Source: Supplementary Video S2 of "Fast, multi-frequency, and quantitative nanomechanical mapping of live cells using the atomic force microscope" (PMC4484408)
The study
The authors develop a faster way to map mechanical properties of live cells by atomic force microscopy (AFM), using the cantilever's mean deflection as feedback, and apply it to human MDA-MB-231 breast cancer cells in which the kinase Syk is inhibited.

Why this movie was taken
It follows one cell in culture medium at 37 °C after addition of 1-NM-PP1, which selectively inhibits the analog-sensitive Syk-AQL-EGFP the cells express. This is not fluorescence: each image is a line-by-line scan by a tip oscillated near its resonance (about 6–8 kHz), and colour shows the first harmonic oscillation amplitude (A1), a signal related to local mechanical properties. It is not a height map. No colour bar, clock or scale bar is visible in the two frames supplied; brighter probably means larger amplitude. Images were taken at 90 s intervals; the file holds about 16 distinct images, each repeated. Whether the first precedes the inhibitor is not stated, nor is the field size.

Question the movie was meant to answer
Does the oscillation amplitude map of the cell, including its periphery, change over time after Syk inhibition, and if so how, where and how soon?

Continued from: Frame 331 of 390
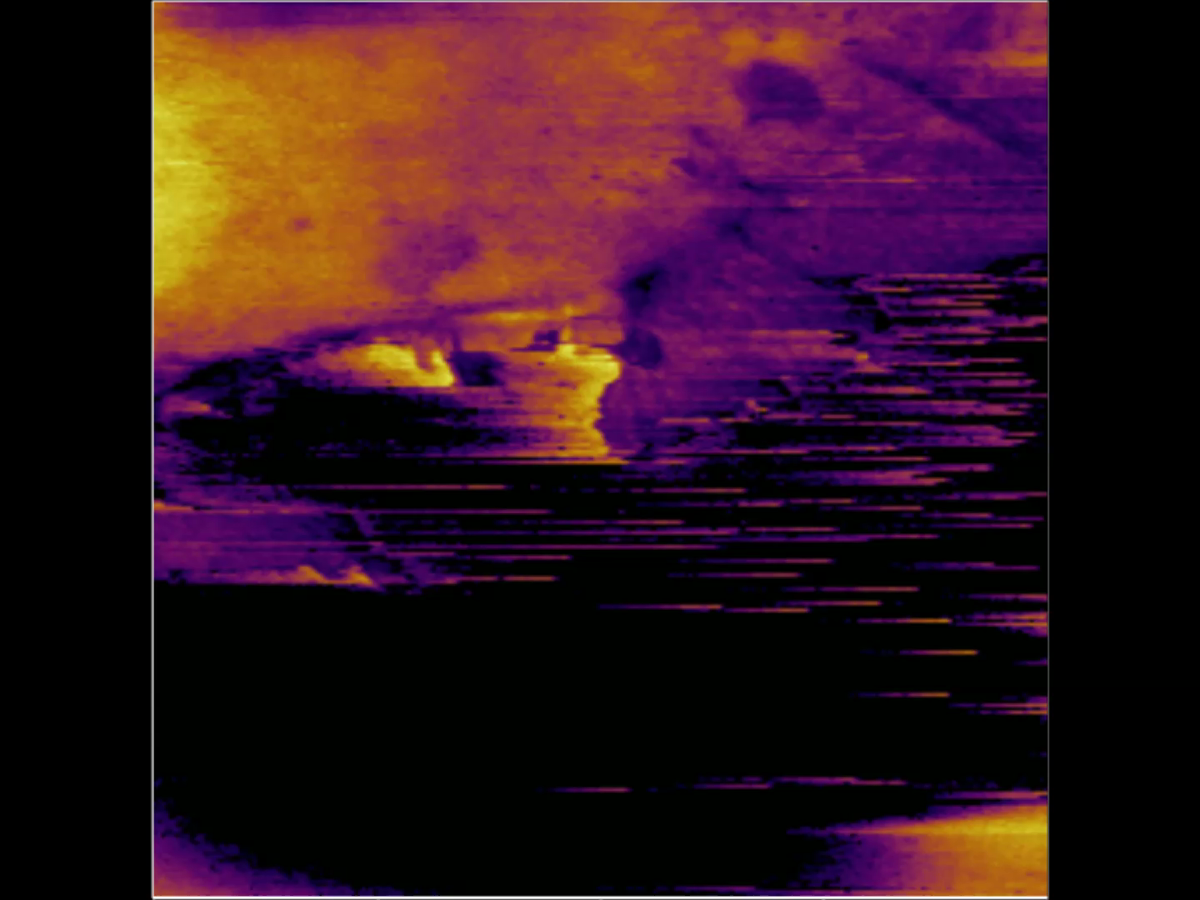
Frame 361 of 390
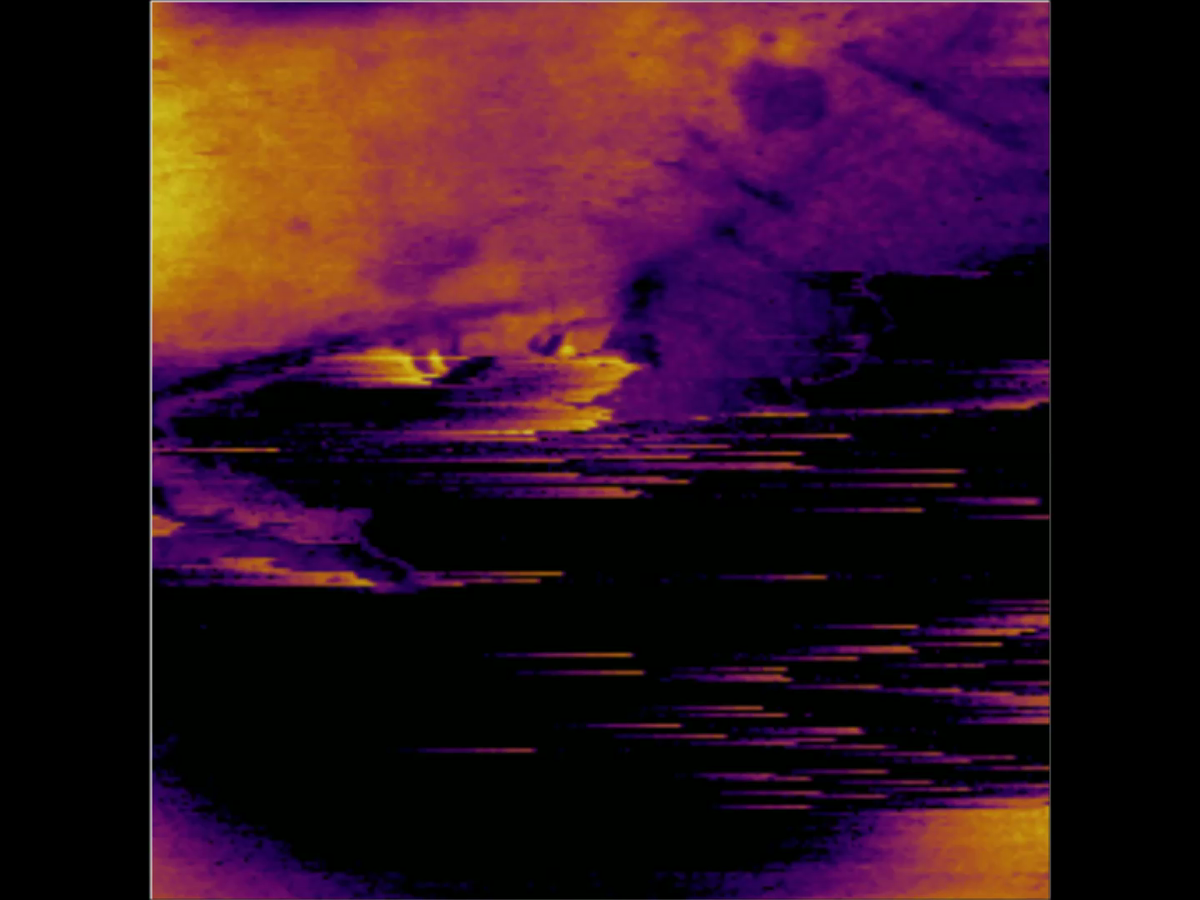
The cell's torn margin changes little over this scan, and its thick body stays anchored. The outer edges of the isolated strip and of the sheet beyond the hole hold, and the narrow strand between strip and body is still there, so adhesions at both ends probably survive. Flashes that crossed the ground beside the sheet have nearly gone and uncover a low-amplitude lobe bordered by a fine, looping strand. In the companion deflection map this loop follows the sheet's persisting outer boundary, so it is probably a residual rim rather than a newly exposed edge.

The losses are small: the high-amplitude flap between hole and sheet and the adjoining lower part of the sheet have each lost a little of their outermost part. Flashes still cross the torn zone and have increased farther out in the gap, so tip contact is not settling overall; loose or dragged material could cause this.

The body's edge beside the hole and the low streaks behind it have scarcely moved, so loss remains confined to the periphery. Altered anchorage after Syk inhibition and tip damage both remain possible.

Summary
A spread MDA-MB-231 cell balances cortical tension against adhesion to the dish, and Syk can influence both. The file holds 13 scans, one before and twelve after the inhibitor; times count from the first post-drug scan (frame 31) at 90 s each. At the start, the body gave high amplitude behind a narrow low band. By frame 31 the edge had drawn back and become jagged, and by 1.5 min (frame 61) it had receded further and much of the body had dimmed. Retraction then slowed, and by 6 min (frame 151) the low belt had spread inward and the edge was scalloped. Inner structures then moved inward while the outer edge largely held.

By about 12 min (frame 271) the thick body ended at a sharp boundary well inside that edge, leaving a thin sheet with an apparent hole. The separation began at the scalloped end one scan earlier. The hole then opened into the gap, and by about 16.5 min (frame 361) an outer strip and part of the sheet remained, probably held by surviving adhesions. Contact flashes still cross the torn zone.

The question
The movie answers this partly. The amplitude map clearly changes. The edge already differs in the first post-drug scan, at an unstated delay; the body dims 1.5 to 3 min later (frames 61 and 91), when the low peripheral belt also widens. The dish stays in place throughout, so the early retraction is real. The largest change, between frames 211 and 271, is separation of body from margin, followed by tearing. Change is strongest at the periphery; the side of the body away from it stays comparatively high.

The movie does not show that Syk inhibition is the cause. It has one cell, a single pre-drug image, no untreated control and an unstated drug delay, and scanning could have torn the sheet. In other work, 1-NM-PP1 at micromolar doses slowed migration of MDA-MB-231 cells carrying no analog-sensitive kinase (PMC13161952). Low amplitude also cannot separate stiffening from thinning over dish.

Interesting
The body withdraws while the outer edge stays (frames 151 to 271), although the edge itself had retracted before. Contraction may have outpaced release of outer adhesions. I am fairly sure of the geometry, but not of the mechanism. Height maps with paxillin and actin imaging, with and without a myosin inhibitor, would test it.

Oblique low-amplitude streaks persist in the remaining sheet (frames 271 and 361) and match straight strands in the companion deflection map of the same cell. They are probably actin bundles carrying tension, though folds are possible. I am fairly sure they are real structures, less sure what they are. AFM registered with LifeAct fluorescence, or laser cutting of a streak, would distinguish these.

The sheet opens inside its outer edge, which breaks later (frames 271 and 301). A thin lamella may rupture where it is weakly anchored, or the tip may perforate it. I have low confidence in either. Imaging drug-treated cells optically without scanning, scanning vehicle-treated cells and drug-treated cells lacking the analog-sensitive kinase, and varying tip force would separate them.

